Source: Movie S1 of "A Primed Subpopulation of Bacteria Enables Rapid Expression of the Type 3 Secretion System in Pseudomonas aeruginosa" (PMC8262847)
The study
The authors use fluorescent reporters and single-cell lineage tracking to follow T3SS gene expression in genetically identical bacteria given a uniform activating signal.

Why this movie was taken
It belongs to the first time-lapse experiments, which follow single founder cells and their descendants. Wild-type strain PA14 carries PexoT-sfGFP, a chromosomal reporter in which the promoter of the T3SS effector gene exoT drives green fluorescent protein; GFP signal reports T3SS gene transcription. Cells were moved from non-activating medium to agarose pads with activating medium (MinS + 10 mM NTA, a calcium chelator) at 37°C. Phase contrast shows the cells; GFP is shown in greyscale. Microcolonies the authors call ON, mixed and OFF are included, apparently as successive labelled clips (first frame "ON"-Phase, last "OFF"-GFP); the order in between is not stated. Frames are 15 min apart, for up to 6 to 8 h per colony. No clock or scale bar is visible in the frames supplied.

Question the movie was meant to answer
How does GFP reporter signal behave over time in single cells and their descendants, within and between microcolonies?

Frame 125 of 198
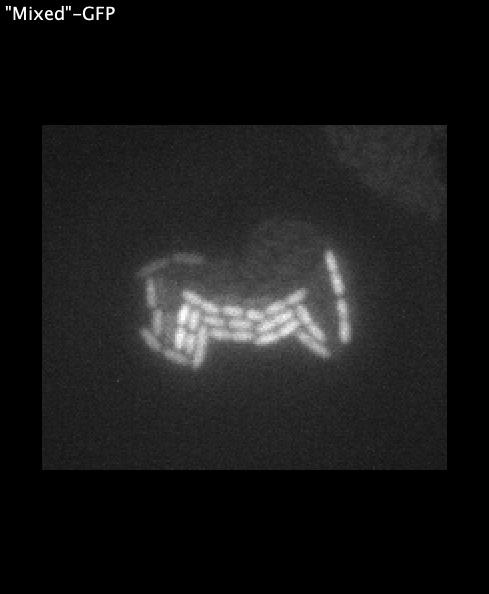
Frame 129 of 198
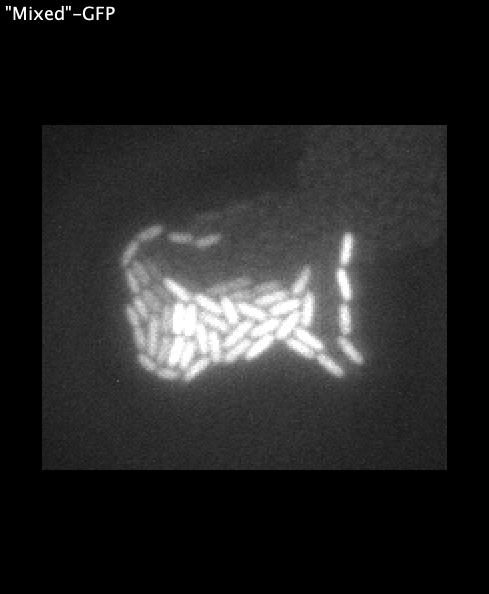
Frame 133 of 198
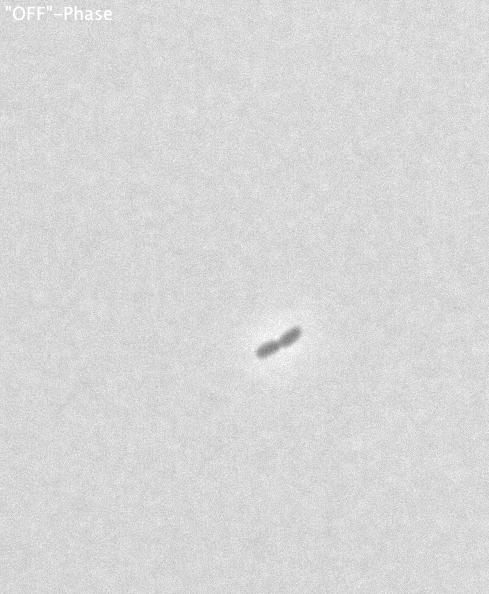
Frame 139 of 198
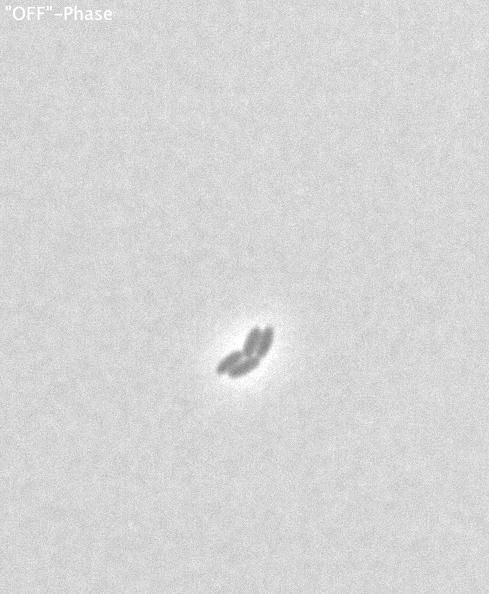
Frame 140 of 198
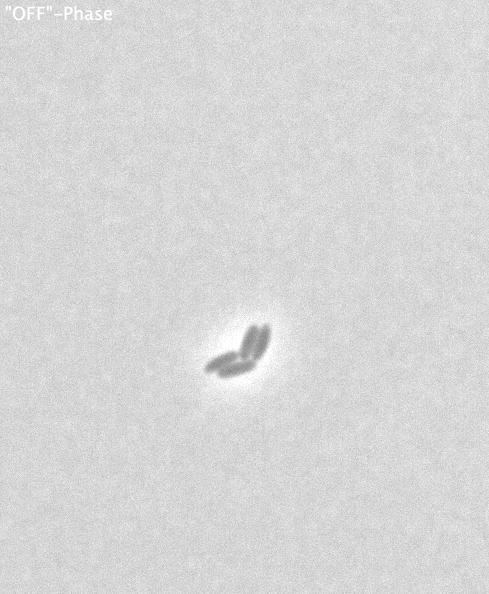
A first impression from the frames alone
Silent cells activate exoT hours after the signal, in close-kin groups that may share a hidden readiness. Seen: from about 5.25 h one rod at the end of the dim branch rises above its dark relatives. It divides and its daughters keep brightening into a curved row, and further faint rods appear nearby and at the far rim. The notes trace two of these groups to sisters that separated at about 4.5 h, before either showed signal. Established: sisters inherit shared cytoplasm, and ExsA acts on its own operon. Inference: a pre-active state, perhaps partial ExsA or assembled secretion channels, may be inherited and cross threshold in both sisters one or two divisions later. Chance or a shared local environment could give the same pattern.

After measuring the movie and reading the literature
Late-switching bacteria appear in families, as already reported
In one clone, some dark bacteria switch on their toxin-delivery genes hours after the signal and their daughters stay on; the paper already reports such late switching, preceded by its master regulator, and one movie cannot show that silent sisters share a hidden readiness.

The test that would decide this finding, whether sisters switch on more alike than equally near non-sisters, could not be run. Crowded rods stayed split in segmentation. What follows is one clone traced by eye.

Pseudomonas aeruginosa switches its type 3 secretion genes fully on only if it already has the regulator ExsA and a built secretion channel. The reader saw dark cells light up hours after the signal in family groups and proposed an inherited readiness.

The late rise is seen. The end rod of the dim branch divides at about 4.5 h. One daughter, A1, overtakes a dim relative by 5.0-5.25 h, and its daughters reach 105-108 grey levels against 67.6 at 6.75 h. Against the whole dim side the early date is not secure: at 5.25 h A1 is only fifth of 28 rod pieces; at 6.0 h its line supplies the top 4 of 34, none passing a strict outlier cut; at 6.75 h its four pieces do pass.

The sister claim is weaker. Of three late groups, one fits sisters separated while dark, one does not, because division and signal appear together, and one is unresolved. In the pair that fits, the second sister lights 0.75-1 h later, beside rods that cast glare.

A dual-reporter clone offers partial support for a hidden step. A late branch exceeds a dark branch in red by 1.6-fold at 3.25 h and 3.9-fold at 4.75 h, in green by 1.2-fold and 1.8-fold. Red leads in contrast, but green is already slightly raised, so I cannot show strict order from this movie. In the non-activating clone a red family row also has slightly more green, 58.0 against 49.8, which may be bleed-through.

The source paper already covers the main point: ON cells arise throughout and yield ON daughters, some cells divide once or more before a daughter and her progeny turn on, and ExsA precedes exoT by about 89 min. Figure 2C and F show mixed-colony behaviour. A 2026 follow-up sees needles without the signal in 5 of 35 PA14 cells. With OFF-colony division times mostly 45-60 min, sisters parting between the hidden and visible steps would be expected.

Verdict: late activation confirmed in this clone; silent-sister inheritance cannot be judged; ExsA or channel inheritance in A1 and A2 is untested. What remains new is an onset correlation nobody has reported in what I read, which the authors' 19 tracked mixed colonies could test.

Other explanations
(1) Independent chance activation of A1 and A2: about 35% for this pair. For: onsets differ by about 0.75-1 h; late starts occur in three places; relative D stays off to 6.75 h. Against: they are direct sisters among mostly dark kin. Not tested.
(2) Shared local environment or contact with the active block: about 10-15%. For: A2 and the inner-edge rods touch bright rods. Against: the upper-rim pair and A1's row lie on the outer rim, and many dim cells beside the block stay dark. No distance statistics made.
(3) Glare: about 5% for A1 (rod-shaped signal, about 40 grey levels above D at 6.75 h); about 25% for A2 and inner-edge rods when first faint.
(4) Mis-assigned descent: about 5% for A1; about 20% for A2 after frame 124, where columns crowd.

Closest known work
Nearest, opened: PMC8262847 (source). Same: late activation in mixed clones, ON daughters, ExsA rise before exoT. Differs: no sister-pair onset correlation seen.
Opened in part (Introduction, early Results, keyword passages): PMC13251382 (2026, follow-up by the same group's line of work, same dual reporter). Same: primed ExsA+ state; needles assembled without activating signal in 5 of 35 PA14 cells. Differs: population level; no silent-sister tracking in the parts read.
Search results only, not opened: PMC10359894 (lineage memory of the mar operon in bacteria), PMC6418128 (sister-cell transcription memory in mammalian cells).
Left as new: only the possibility that sisters separated while dark have correlated onsets, on one uncertain pair.

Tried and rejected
Automated tracking and all-pairs sister/neighbour correlation: not possible with the segmentation reached. Upper-rim pair as a second silent-sister case: rejected, signal and division coincide. Descent of A1 from the active branch: rejected by eye-tracing. My first statement that the non-activating row has 'GFP unchanged': withdrawn after measurement. My first hand-placed dual-reporter lines missed rods at some times; re-centred in a check, which weakened the claim of a strict red-then-green order. A colony-wide outlier test did not confirm A1 at 5.25 h. Two searches found no T3SS sister-onset paper, from a limited search.

